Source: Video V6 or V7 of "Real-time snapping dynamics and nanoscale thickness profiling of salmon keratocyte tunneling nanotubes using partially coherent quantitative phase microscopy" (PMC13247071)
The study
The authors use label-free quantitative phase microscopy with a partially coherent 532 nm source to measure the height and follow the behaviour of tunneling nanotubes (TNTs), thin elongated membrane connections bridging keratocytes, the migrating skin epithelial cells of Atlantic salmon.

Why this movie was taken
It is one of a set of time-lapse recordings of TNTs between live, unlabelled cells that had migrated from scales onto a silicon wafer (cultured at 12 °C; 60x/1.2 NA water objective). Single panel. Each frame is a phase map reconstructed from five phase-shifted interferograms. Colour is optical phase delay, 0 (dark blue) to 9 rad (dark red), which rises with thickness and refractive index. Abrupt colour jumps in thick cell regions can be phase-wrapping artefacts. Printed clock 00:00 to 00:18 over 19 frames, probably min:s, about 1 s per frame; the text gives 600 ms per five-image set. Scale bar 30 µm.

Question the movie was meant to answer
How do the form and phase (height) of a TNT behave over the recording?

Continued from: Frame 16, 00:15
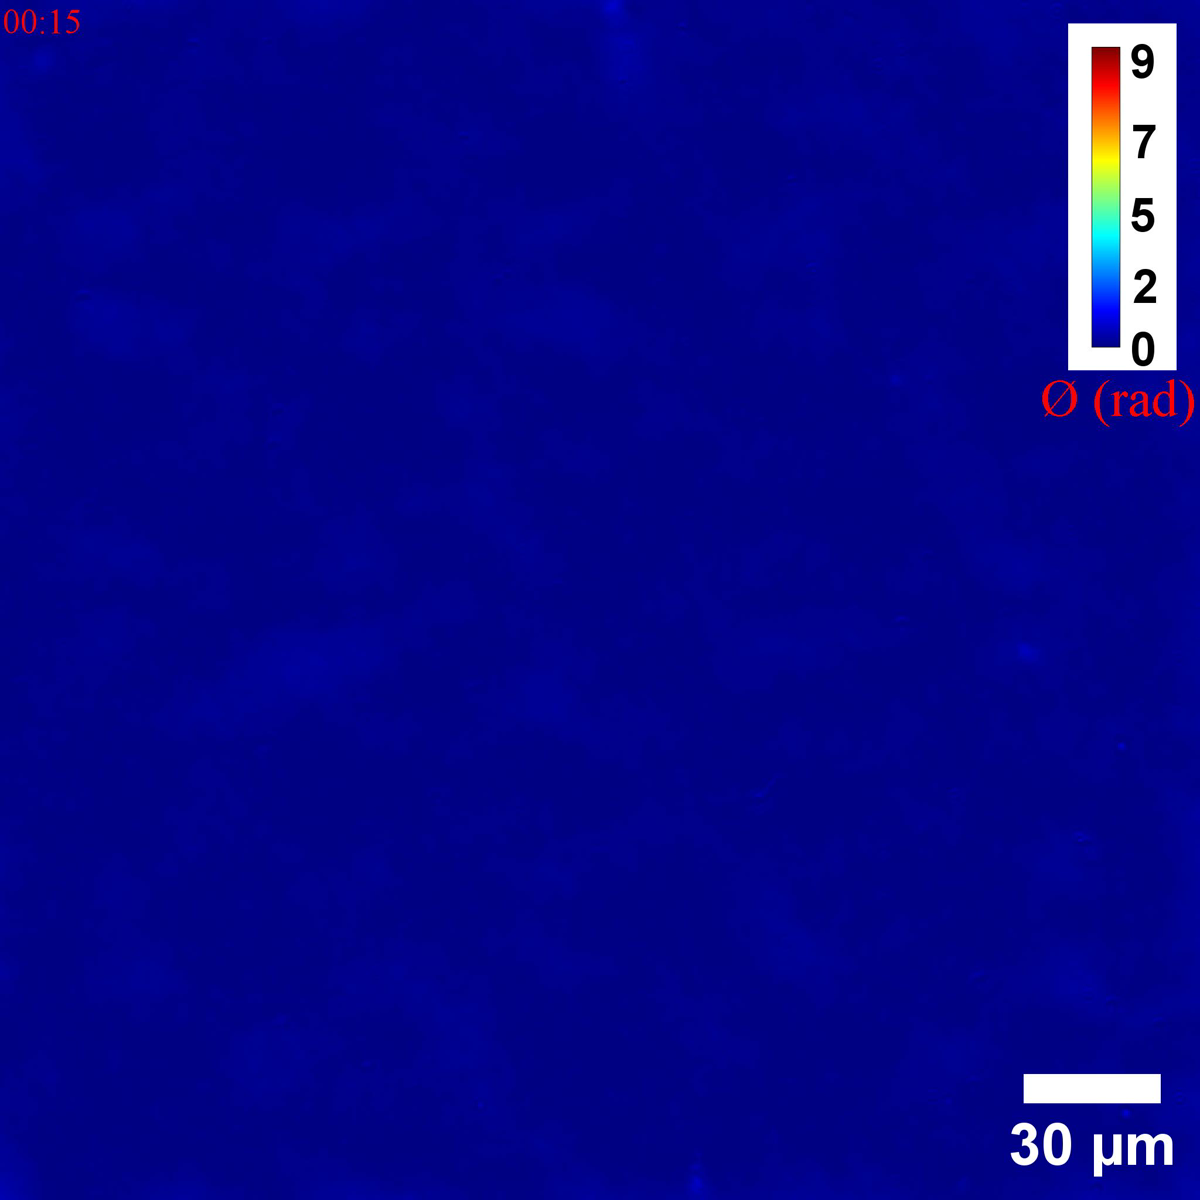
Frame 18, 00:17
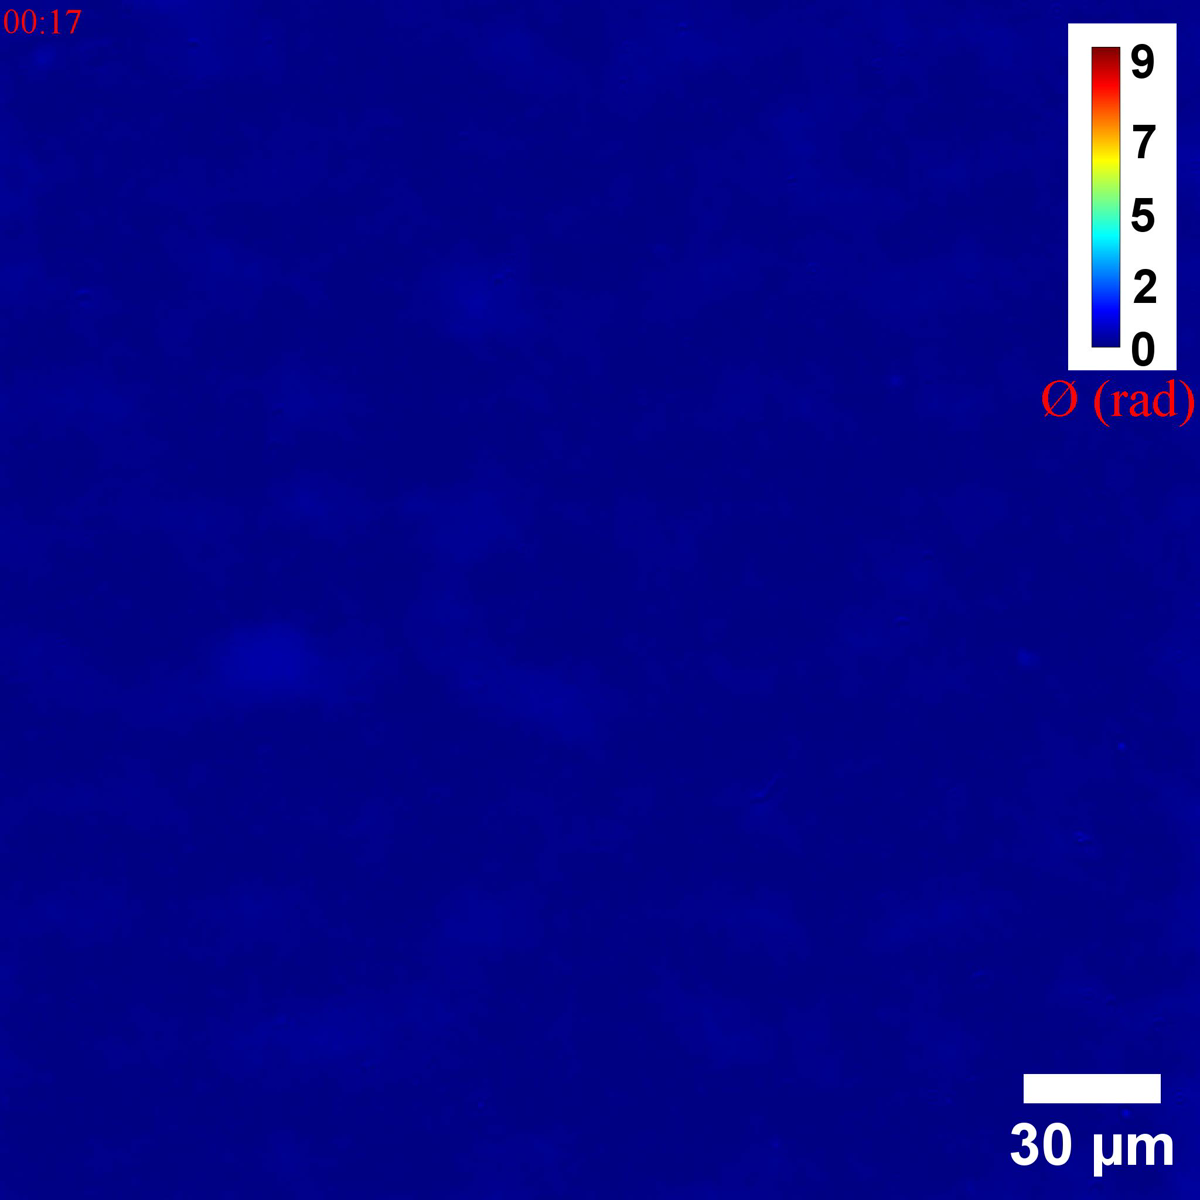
Both remnants of the snapped tether have now left the view or become too faint to detect, so the connection is lost across the whole field. The spindle-side tip, about 5–10 µm long at 00:15, is gone one second later, as expected if it kept recoiling. The far remnant goes more gradually: from nearly 20 µm into view at 00:15 it draws back to a faint trace within a few micrometres of the edge at 00:16, and is undetectable at 00:17. Retreat by some 12–15 µm in a second is still far above crawling, and fits recoil running on after its first fast phase, although so faint an end is hard to place.

No strand, bead or residue is detectable along the tether's former path. This fits a tube that was mostly free of the wafer, although thin membrane fragments could be lost in the background. The broad patches that come and go are no stronger than earlier background fluctuations, so they are not evidence of returning material. Fixed specks persist, and nothing suggests reconnection.

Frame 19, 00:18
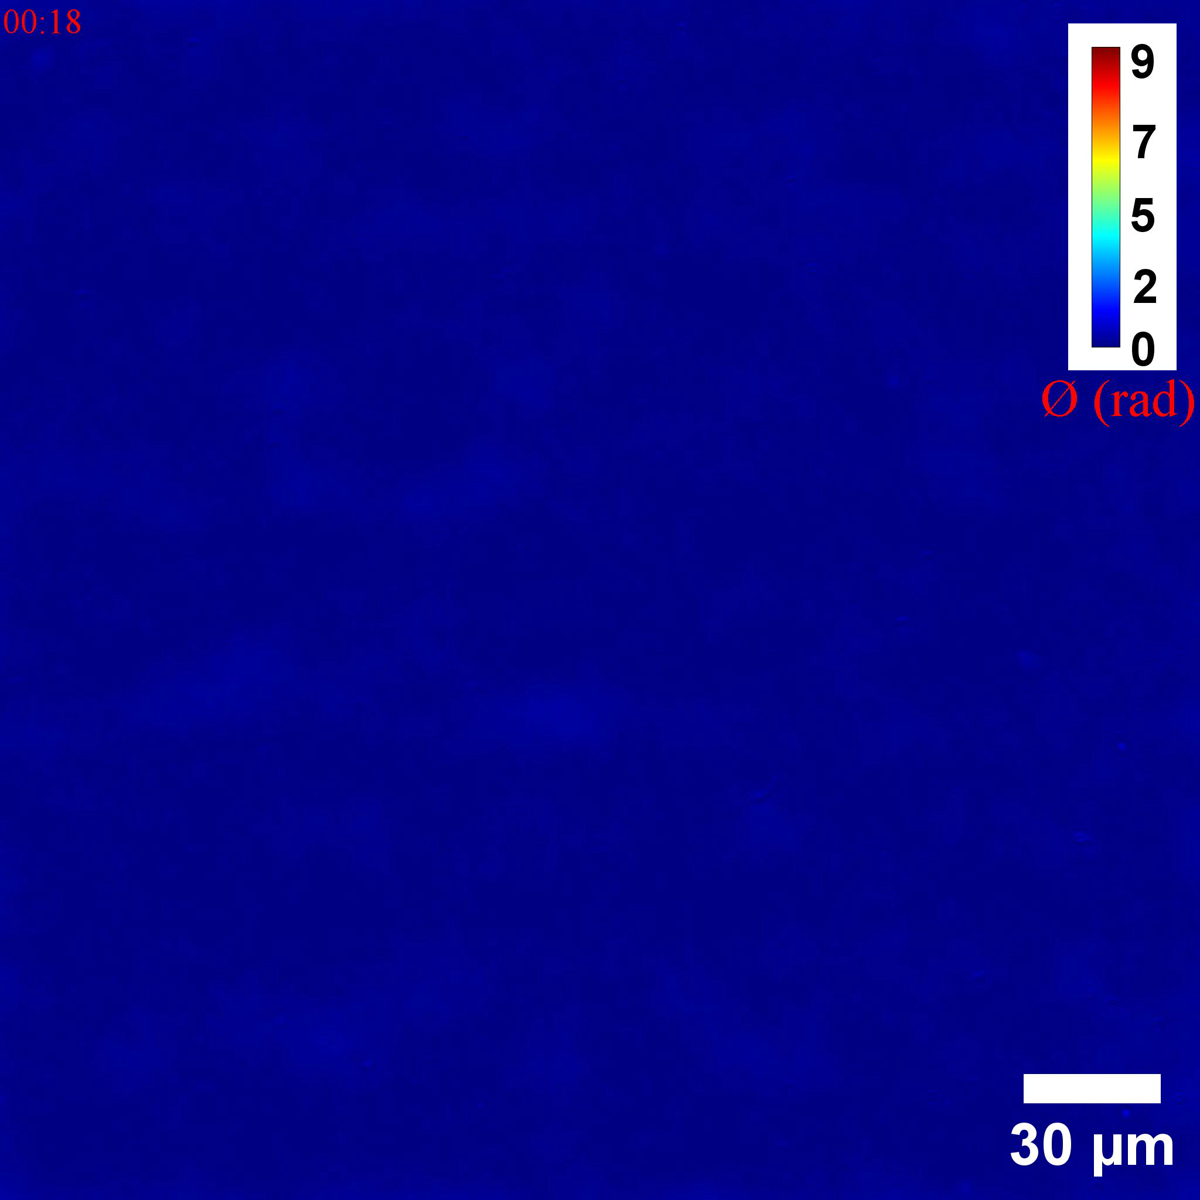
The system shows no further visible change: the tether stays absent across the whole field, with neither remnant returning and no new process entering from the edges. The faint broad patches have rearranged within a second, while the fixed specks remain, so these patches are background fluctuation rather than membrane or cytoplasm left behind.

Two empty frames fit a completed rupture in which both strands were withdrawn toward bodies now out of view, and they make a brief loss of focus less likely, though not excluded. Any reconnection would probably need the cells to meet again or extend new protrusions, which at keratocyte crawling speeds takes minutes rather than seconds over a gap this wide. Whether the retracted membrane was reabsorbed, and whether the cells resealed, cannot be judged here. The recording thus supports slow stretching, then abrupt failure, but gives no reliable tube height during the break.

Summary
Migrating salmon keratocytes probably drew this tether out as they separated; it spans more than 200 µm and tapers from a spindle-shaped, probably cellular body. From 00:00 to 00:11 the tube stays straight, as expected under tension, while spindle and tube swing sideways by up to about 1.8 µm and, after 00:07, partly back. By 00:11 the farthest swelling has moved about 7 µm away from the spindle, the middle one 6 µm, the nearest about 4 µm, and the spindle only about 1 µm. This gradient fits a slowly stretching tube, probably pulled by an unseen cell.

At 00:12 the spindle appears doubled, probably because it moved during the five exposures as the tether gave way. By 00:13 the connection has very probably snapped: the spindle has shifted more than 30 µm and two remnants withdraw in opposite directions at tens of µm per second, far above crawling speed, which suggests release of stored membrane and cytoskeletal tension. By 00:17 no remnant is detectable, and none returns by 00:18. Another recording of the set, with the cells in view, shows a similar spindle strung on a tether between two cell groups; it turns ragged in the frame before both ends recoil, which supports this reading. Here the cells' own behaviour, and any cargo transfer between them, remain out of sight.

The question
Partly answered. Form is followed well: the tube is straight and the stretch from spindle to farthest swelling lengthens by about 6 µm, or 5%, (00:00 to 00:11), then very probably ruptures and recoils (00:12 to 00:15), leaving an empty field (00:17 to 00:18). That is roughly 0.5 µm/s. In cultured human kidney cells, nanotubes that broke within five minutes were lengthening at only about 1 µm/min (PMC9551289), so failure at this rate is unsurprising.

Phase is answered less well. The spindle's body stays near 4–5 rad and its core near 7 rad until 00:11, with its summed phase steady to within a few percent, so no bulk transfer is evident. The two larger swellings hold about 1.5 rad and the nearest about 0.75 rad, except that the farthest fades slightly. Where the tube thickens toward the unseen partner, its phase summed across the width falls by about 30%, but that taper is also sliding out of view, so thinning cannot be separated from movement. The mid-tube is too close to background to read. The rise at 00:12 and all phase during the break are unreliable because of motion between exposures. Phase also mixes height with refractive index.

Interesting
Stretch looks uneven. From 00:00 to 00:11 the gap between the near and middle swellings grows by about 2.2 µm (10%), against about 4% for the next gap and for the stretch between spindle and nearest swelling. This could be a softer segment, possibly a weak point, or a lagging cargo. Confidence is moderate in the difference, low in its cause; membrane and F-actin labels with faster imaging could locate thinning.

The break may lie between the middle swelling and the spindle. At 00:13 the far remnant carries two groups of beads spaced like the two larger swellings, as if both were carried off to that side. Confidence is low to moderate; single-exposure imaging at high speed would settle it. A small widening between the spindle's neck bump and paired bumps is within measurement error, so it does not show the neck feeding the tube.

The spindle recoils along with its strand, suggesting it was weakly attached to the wafer. In cell sheets from fish scales, cells lacking substrate adhesion can form bridges between other cells (PMC8918985), so the spindle could be such a cell, stretched between neighbours. Confidence in the recoil is fairly high, in weak adhesion moderate, in this identity low. Adhesion imaging would test attachment; laser cutting with and without actin or myosin inhibitors would separate passive recoil from contraction.

